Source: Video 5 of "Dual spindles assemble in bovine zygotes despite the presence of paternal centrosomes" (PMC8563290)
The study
The authors use in vitro fertilised bovine zygotes, which inherit centrioles from the sperm, and combine immunofluorescence of fixed zygotes with live light-sheet imaging to study how microtubules are organised around the two parental genomes during the first division.

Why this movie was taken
It is part of the live imaging series and shows the entire imaged volume of one untreated zygote whose two pronuclei lay about 60 µm apart at the start. mRNA was injected at the pronuclear stage. Magenta is H2B-mCherry (chromatin). Green is a microtubule marker: the caption says EGFP-MAP4 (microtubule lattice), but the legends of the matching figures say EB3-mEGFP2 (growing microtubule tips), so which one is unsure. Single panel, 3D rendering, one volume every 2.5 min; the printed clock runs from 0 to 3 h. Recording starts 2.5 min before the first pronuclear envelope breaks down. Scale bar 10 µm.

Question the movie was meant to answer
When the two pronuclei start far apart, how do the microtubules and the two sets of chromosomes behave through the first mitosis, and how does the zygote then divide?

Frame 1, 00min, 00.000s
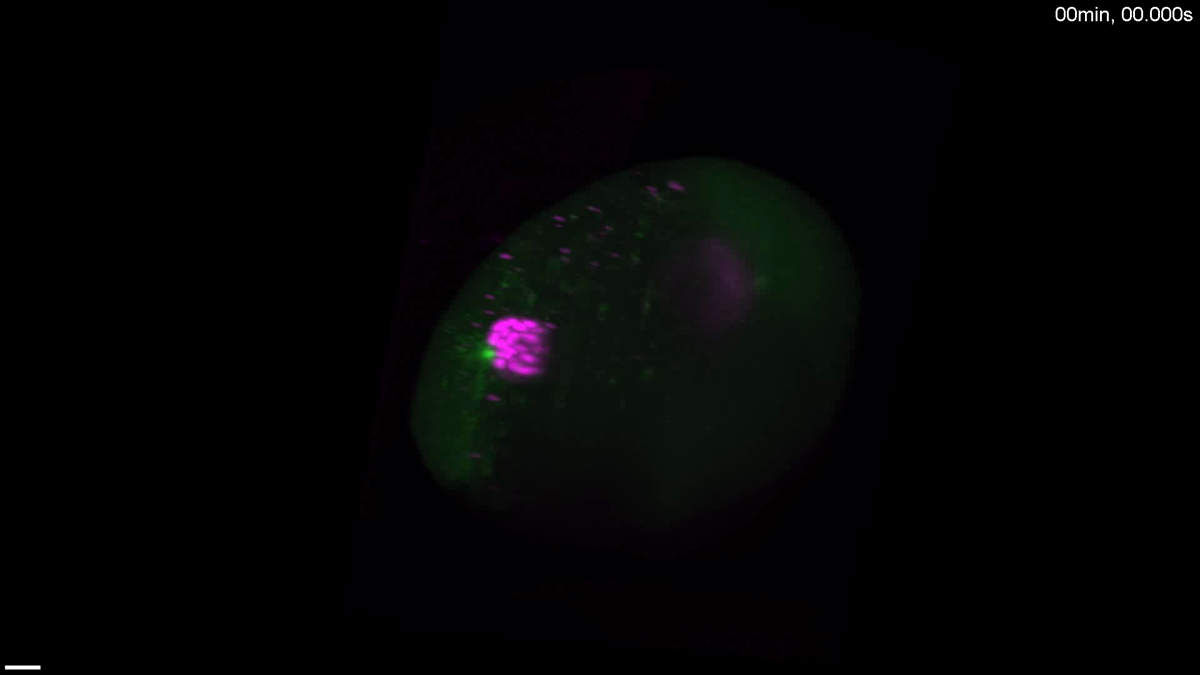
This is a one-cell bovine embryo whose two parental genomes are still packaged in separate pronuclei. In such zygotes the sperm brings the centrioles. The centrosomes they form normally nucleate microtubules that draw the pronuclei together. After envelope breakdown a spindle first forms around each genome, and the two normally align and fuse in early metaphase, before segregation (PMC9528162). Here the pronuclei remain about 60 µm apart on the eve of breakdown, so the experiment asks whether microtubules can still unite two distant genomes, or whether the two arrays stay apart, and what that does to division.

The zygote is at late prophase. H2B resolves into thick, separate threads in the pronucleus near the cortex, so its chromosomes are already well condensed while still gathered in a rounded territory. A bright microtubule focus sits against its cortex-facing side, probably a centrosome. The other pronucleus gives only a broad, dim H2B haze; its chromatin may be less condensed, but it probably lies deeper, where scattering blurs it. A faint microtubule spot beside its far edge could be the second centrosome, which would leave the two centrosomes split between the pronuclei. No spindle exists yet. H2B specks scattered through the cytoplasm are probably not chromosomes. Neither pronucleus can be assigned to a parent.

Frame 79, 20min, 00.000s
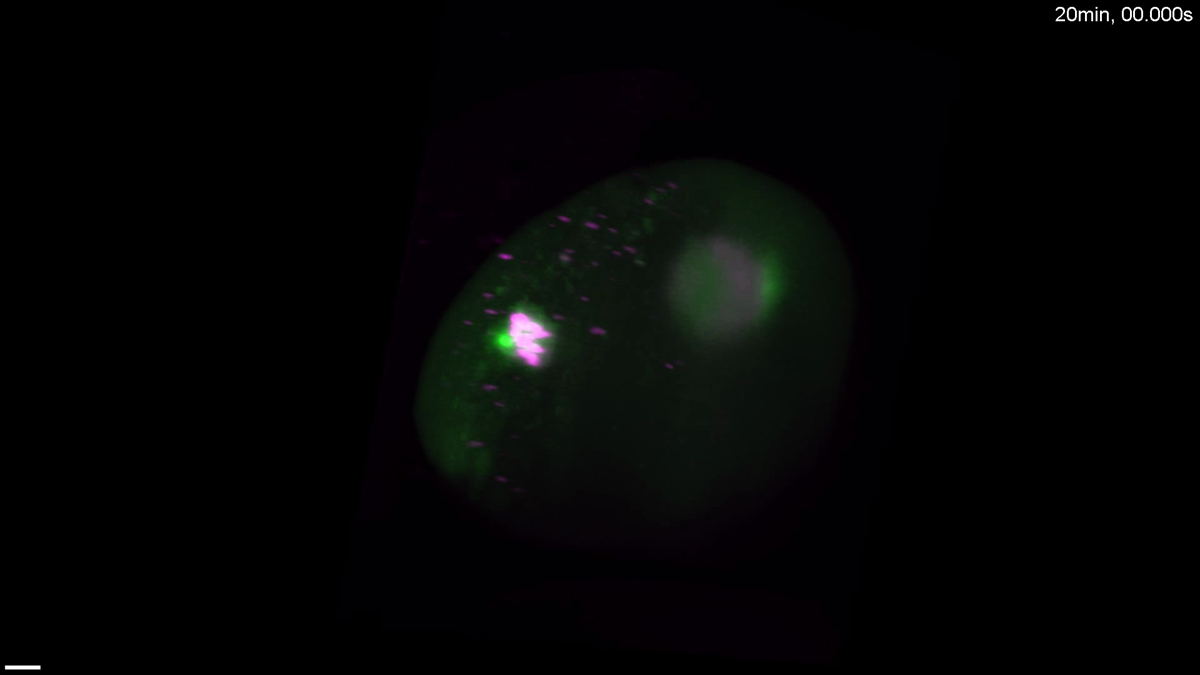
The two pronuclei enter mitosis one after the other, each beginning to build microtubules around its own chromosomes. At the cortex-side pronucleus, the microtubule marker starts to rise among the chromosomes by 5 min, the focus brightens, and the chromosomes draw together over the first 10 to 12 minutes into a compact, irregular cluster that the marker now overlaps. This fits early envelope breakdown followed by microtubule capture and nucleation around chromatin, though the array still shows only one clear pole.

The distant pronucleus lags. Its adjacent focus strengthens from about 7.5 to 10 min, well before its own envelope opens, supporting the idea that the centrosomes are split between the pronuclei and mature on a shared schedule. The microtubule marker stays out of its rounded territory until 15 min, then floods it between 17.5 and 20 min, so its envelope has probably just become permeable, about 15 minutes after the first. This may be soluble marker entering rather than assembled microtubules, and blur hides its chromosomes.

The genomes remain far apart, with no visible microtubule bridge between them.

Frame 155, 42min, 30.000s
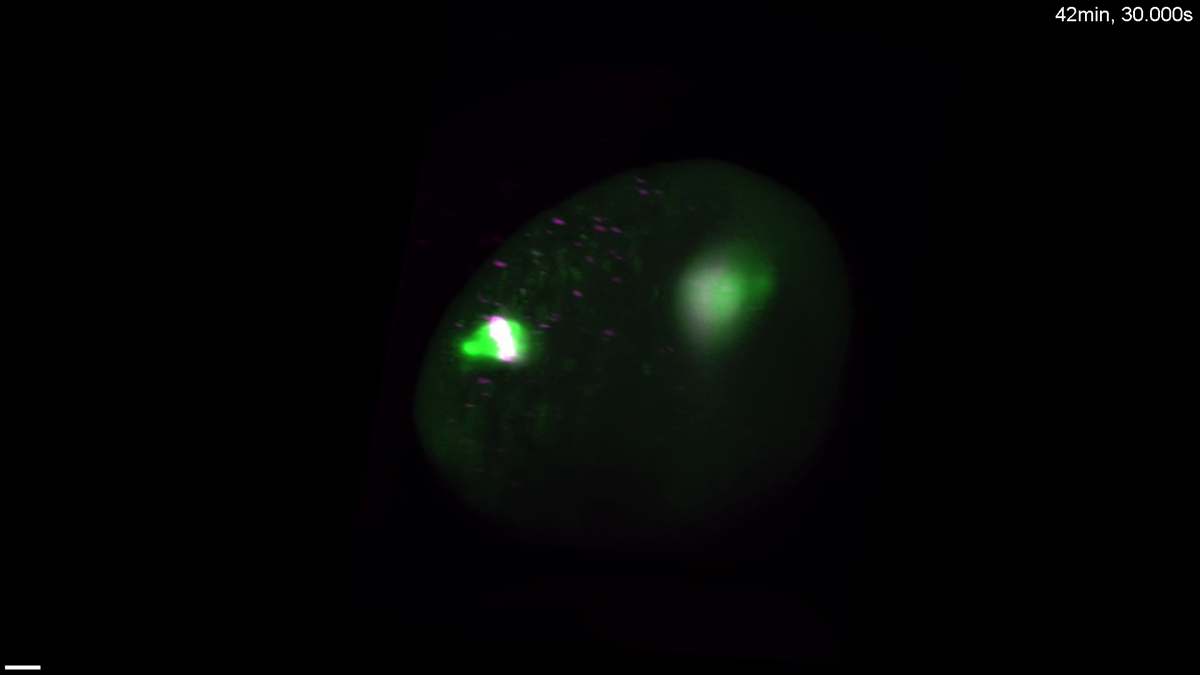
Each parental genome is now building its own spindle, and the two remain about 54 to 59 µm apart. The cortex-side chromosomes gather from an irregular cluster into a narrow band by 35 to 42.5 min, lying across a microtubule array that tapers to the bright cortical focus. This is probably congression to a metaphase plate. Weaker microtubules also lie on the inner face, without a sharp focus. If each genome has only one centrosome, chromatin-driven nucleation is probably supplying that second half.

The distant genome follows later. Its H2B is already biased toward the adjacent focus at 20 to 22.5 min, then the round territory collapses into a band by 27.5 min, confirming that envelope breakdown lagged. A small H2B lobe left on the inner side joins the band by 30 min, and the whole band then moves some 5 µm away from its focus by 35 min, while a microtubule cone lengthens between them. This suggests that chromosomes first pulled toward the single pole are being pushed or pulled back to congress. The marker spreads over the chromatin by 42.5 min, although blur hides whether a second pole exists.

The two foci sit on opposite outer sides, and no microtubule bridge is visible. Neither chromosome set has segregated yet.

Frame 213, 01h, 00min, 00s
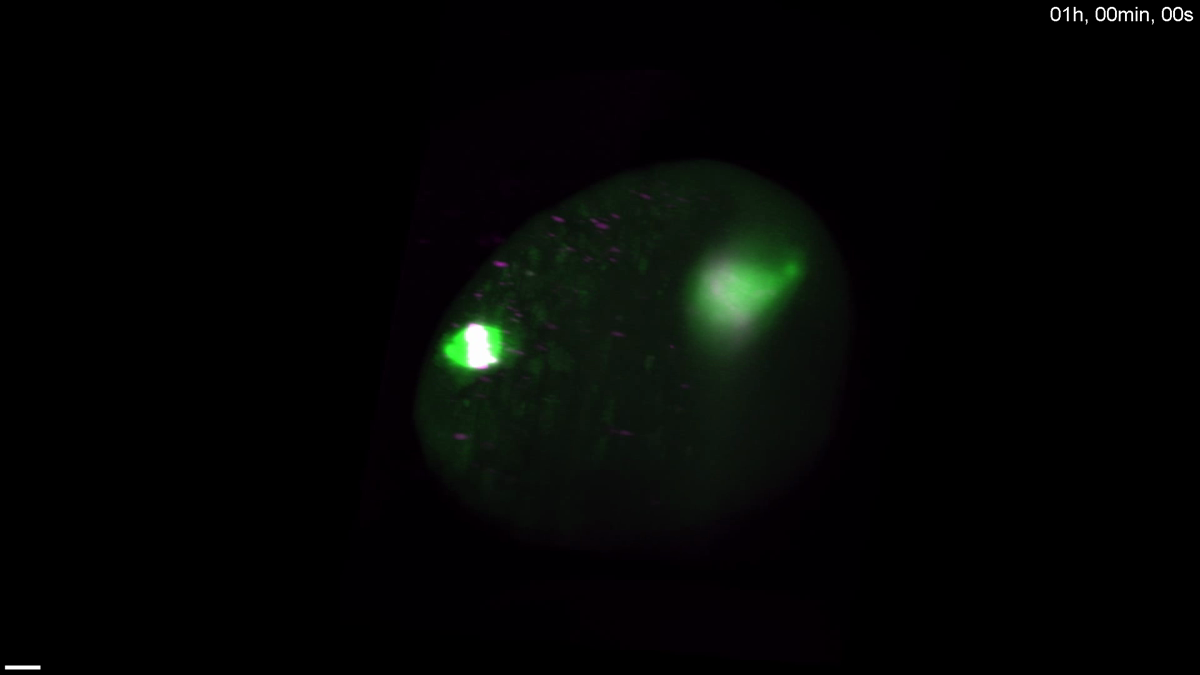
Both genomes are held in separate spindles that mature without starting anaphase, while the two assemblies drift further apart. The cortex-side chromosomes straighten into a compact plate. The inner half-spindle, weak before, fills in as a broad, blunt array, so the plate now sits near the middle of a short spindle about 15 µm long, with only its cortical pole clearly pointed. This is consistent with the second half being organised around chromatin without a strong centrosome, though an unresolved pole is possible.

The distant genome's microtubules become a distinct fan converging on a sharper outer focus. Its inner side shows no comparable pole, but blur limits that reading.

The cortex-side plate creeps steadily outward by about 7 µm and the distant chromosomes by about 5 µm, widening their projected separation to roughly 70 µm. The outer poles lead: the cortex-side one comes about 5 µm closer to the cortex and the distant one about 9 µm, stretching ahead of its chromosomes. The cell outline barely moves, so this is not whole-zygote rotation. Cortical dynein pulling on microtubules from each outer pole is a plausible cause, but is not shown here. There is still no visible bridge that could unite the genomes.

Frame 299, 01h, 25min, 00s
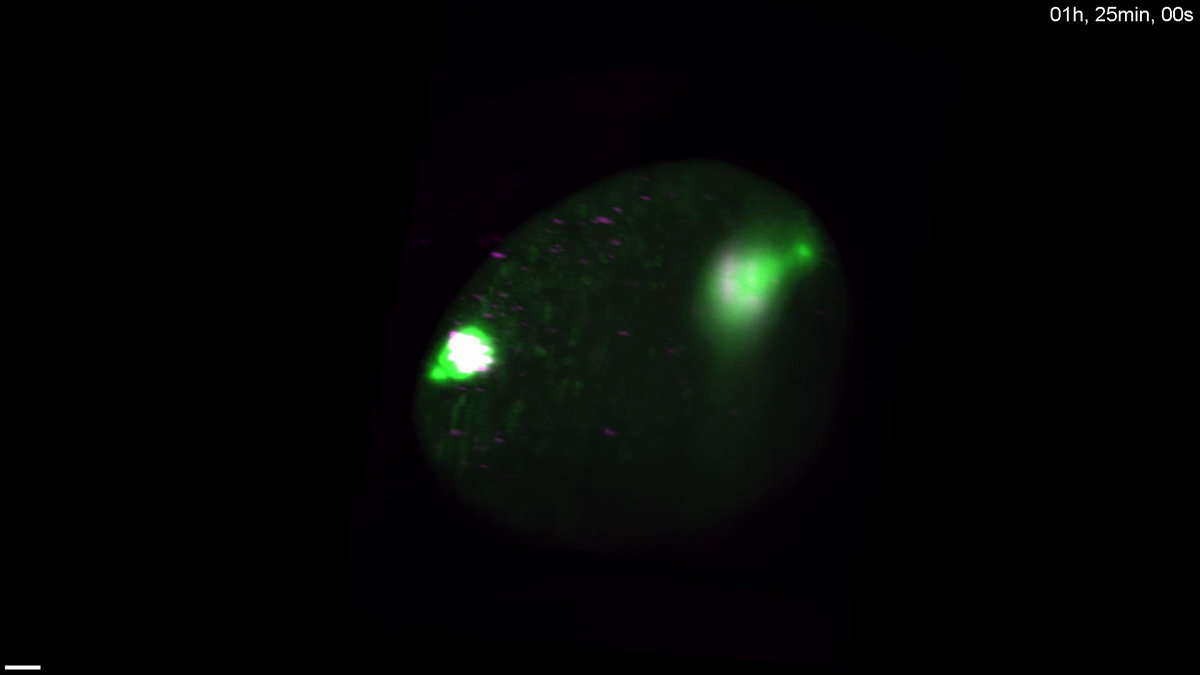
The two genomes remain in separate metaphase spindles, with no chromosome segregation more than an hour after the first envelope breakdown. Between 1 h 02.5 and 1 h 12.5 min, the cortex-side chromosomes change from a narrow plate into a rounded mass about 13 µm across, and the inner microtubule array is no longer distinct. The spindle has tilted, presenting its plate face-on and hiding the inner half: a close-up of what appears to be the same spindle from another side (Video 4) still shows a tight plate with microtubules on both faces at 1 h 25.

Both outer poles keep moving, by roughly 6 to 8 µm. The distant pole comes about 5 µm closer to the cortex and stays linked to its chromatin by a narrowing microtubule neck. The cortex-side pole is already about 5 µm from the cortex and gets no closer; it slides sideways along it, swinging the spindle axis. Cortical pulling on each pole would explain both paths, with the chromosomes following less far, though no motor is labelled. No bridge joins the genomes, and no furrow has formed.

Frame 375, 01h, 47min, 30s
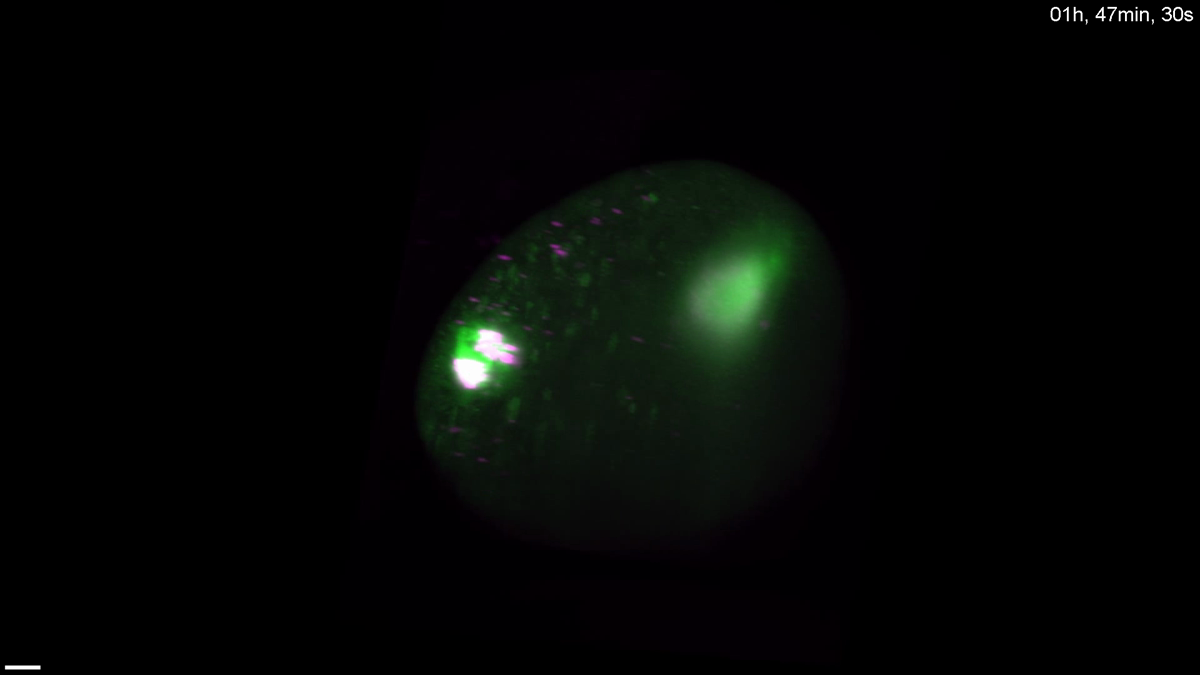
Both genomes enter anaphase at almost the same moment, each inside its own spindle and without ever having met. The cortex-side chromosomes stay in one mass until 1 h 40, loosen at 1 h 42.5, and by 1 h 47.5 form two groups about 10 µm apart with microtubules between them, as expected when cohesin is cleaved and a midzone forms. The group nearer the former pole is compact. The other is ragged; a view from another side of what appears to be this spindle (Video 4) shows it spread wide, so its pole probably gathers chromosomes less well.

The distant H2B mass dims and spreads inward along its pole axis from 1 h 42.5 to 1 h 45, lengthening from about 17 to 22 µm by 1 h 47.5, although blur keeps its two sets from separating cleanly here. The cortical focus creeps around the chromatin, then ceases to be distinct as the chromosomes part, and the distant focus fades into a diffuse streak. Onsets within a frame or two of each other, despite envelope breakdown staggered by about 15 min, suggest a shared cytoplasmic signal, probably APC/C-driven loss of securin and cyclin B, which is not reported here. No furrow has formed.

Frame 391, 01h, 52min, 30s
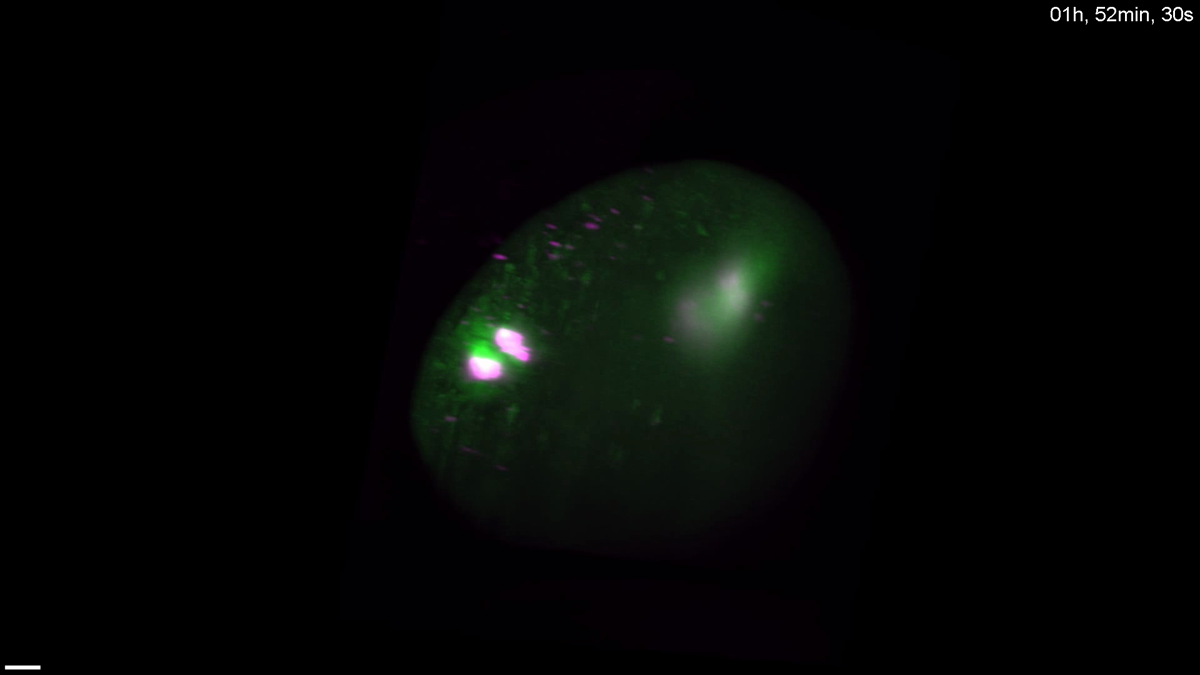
The distant genome's sister chromosomes now resolve, so the zygote visibly holds four chromosome groups from two independent anaphases. Its H2B, already lengthening since about 1 h 45, extends further inward and by 1 h 52.5 forms two masses about 13 µm apart, roughly in line with its outer pole. It probably resolves later than the cortex-side pair because it lies deeper and not because it started later, which strengthens the case for a shared anaphase trigger. The inner mass is fainter; depth may contribute, but a closer view of what appears to be this spindle (Video 3) also shows it more dispersed than the outer one.

The cortex-side chromosomes look like two compact masses. Seen from another side (Video 4), however, the set away from the former pole is still a bent plate with an arm trailing toward the midzone, so some of its chromosomes lag. The projected gap stays near 10 µm, with midzone microtubules still between the sisters, while the pair shifts about 4 µm inward.

The microtubule marker keeps falling around the distant chromosomes, consistent with spindle disassembly as Cdk1 activity falls. No furrow has formed.

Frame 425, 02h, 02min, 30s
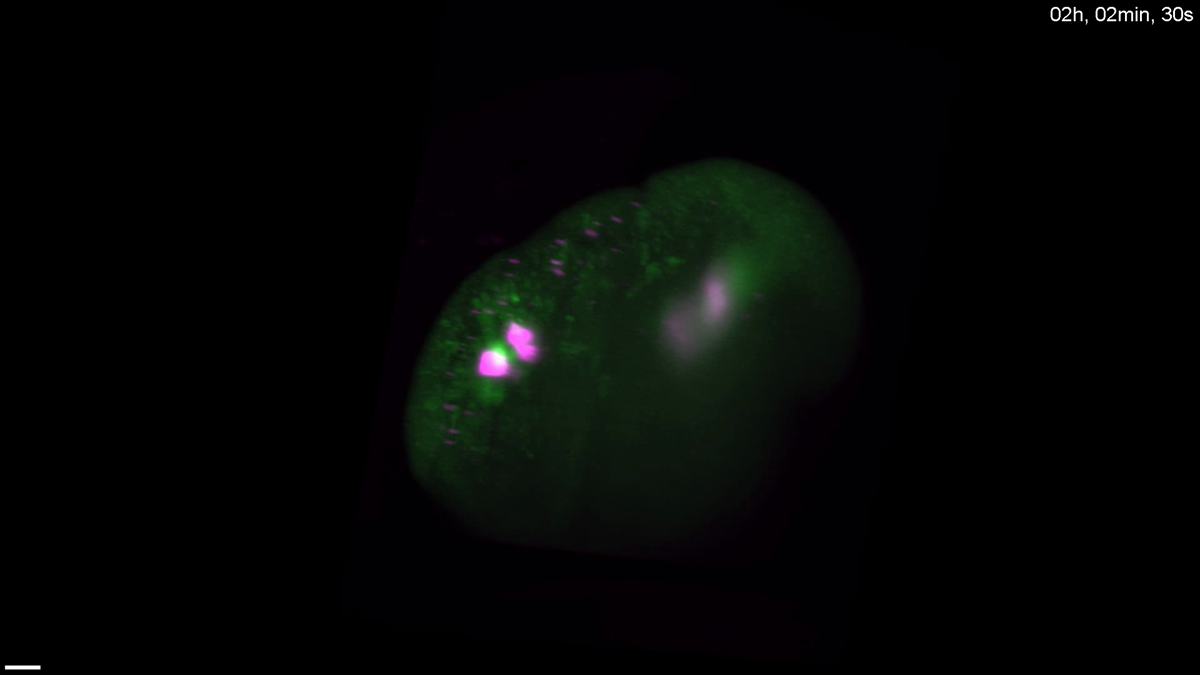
The zygote starts cytokinesis, and its furrow forms around the distant spindle rather than midway between the two genomes. The cortex dimples on both flanks of that spindle at 1 h 55, about 10 minutes after anaphase onset. By 2 h 02.5 one dimple is a sharp but shallow notch about 2 µm deep, while the opposite flank carries a broader indentation already about 6 µm deep. The line joining them crosses the distant spindle close to its outer sister, slightly outward of the midzone, as expected if that spindle's microtubules position a contractile actomyosin ring through RhoA, which is not labelled here. Shallow flattening near the cortex-side spindle could be a second furrow starting, but is not yet convincing.

The sister groups barely part further, staying about 10 and 13 µm apart, so spindle elongation is limited. The distant pair slips inward by about 5 µm, leaving it uncertain whether the furrow will separate the sisters. Around it the dense microtubule signal fades, while a diffuse fan spreads into the outer lobe, probably a telophase aster. The cortex-side microtubules narrow to a small bright bundle between the sisters, consistent with midzone compaction.

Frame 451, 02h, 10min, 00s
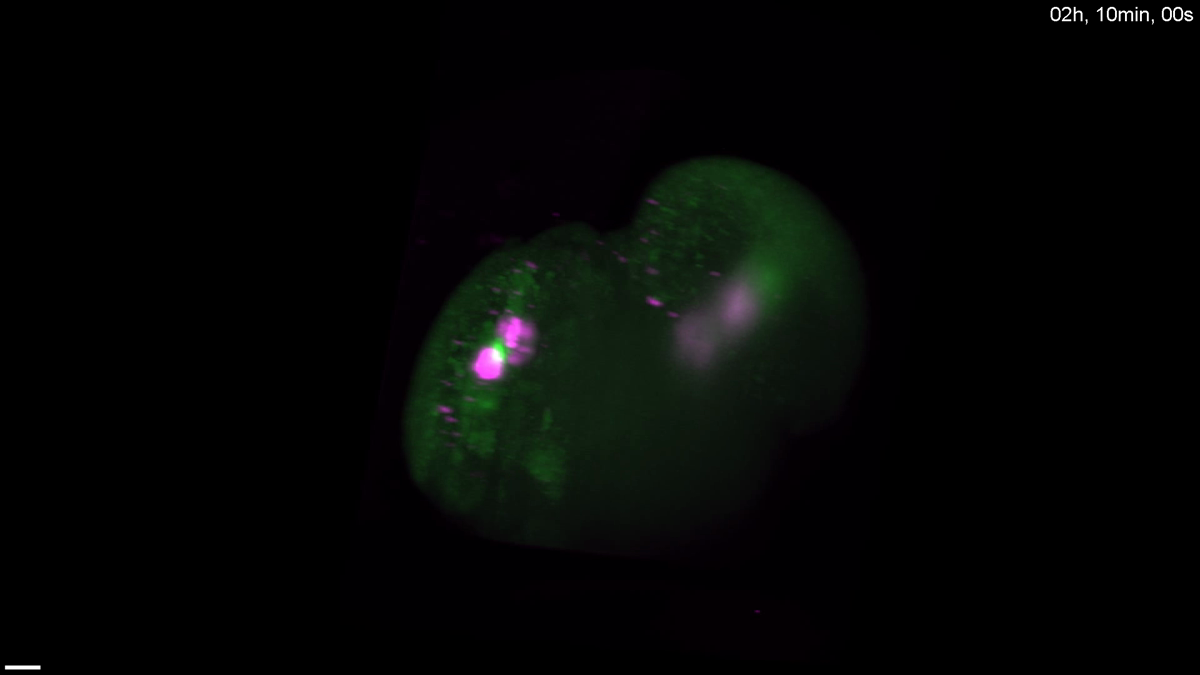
The zygote's main furrow is now ingressing steadily. The notch beside the distant spindle deepens at every step, from about 2 to 10 µm, and by 2 h 10 is a cleft, with a broad outer lobe rounding up beyond it, as expected for a contracting actomyosin ring. The opposite indentation, which led at first, stalls near 7 µm, so ingression has become one-sided. A line between the two now passes between the distant sisters: the notch has shifted inward and the outer sister outward. The sisters part only from about 13.5 to 15.5 µm, so the furrow could still fall between them, but small further shifts would decide this. The microtubule fan beside the outer sister persists and may help move it.

A shallow second indentation develops near the cortex-side spindle, leaving a small bulge between the two notches. It may be a second furrow, but does not align clearly with that spindle's midzone. There the sisters stay about 10 µm apart around a bright bundle, probably the compacted midzone. The inner set loosens into a rounder, lobed mass, perhaps early decondensation into separate nuclear lobes.

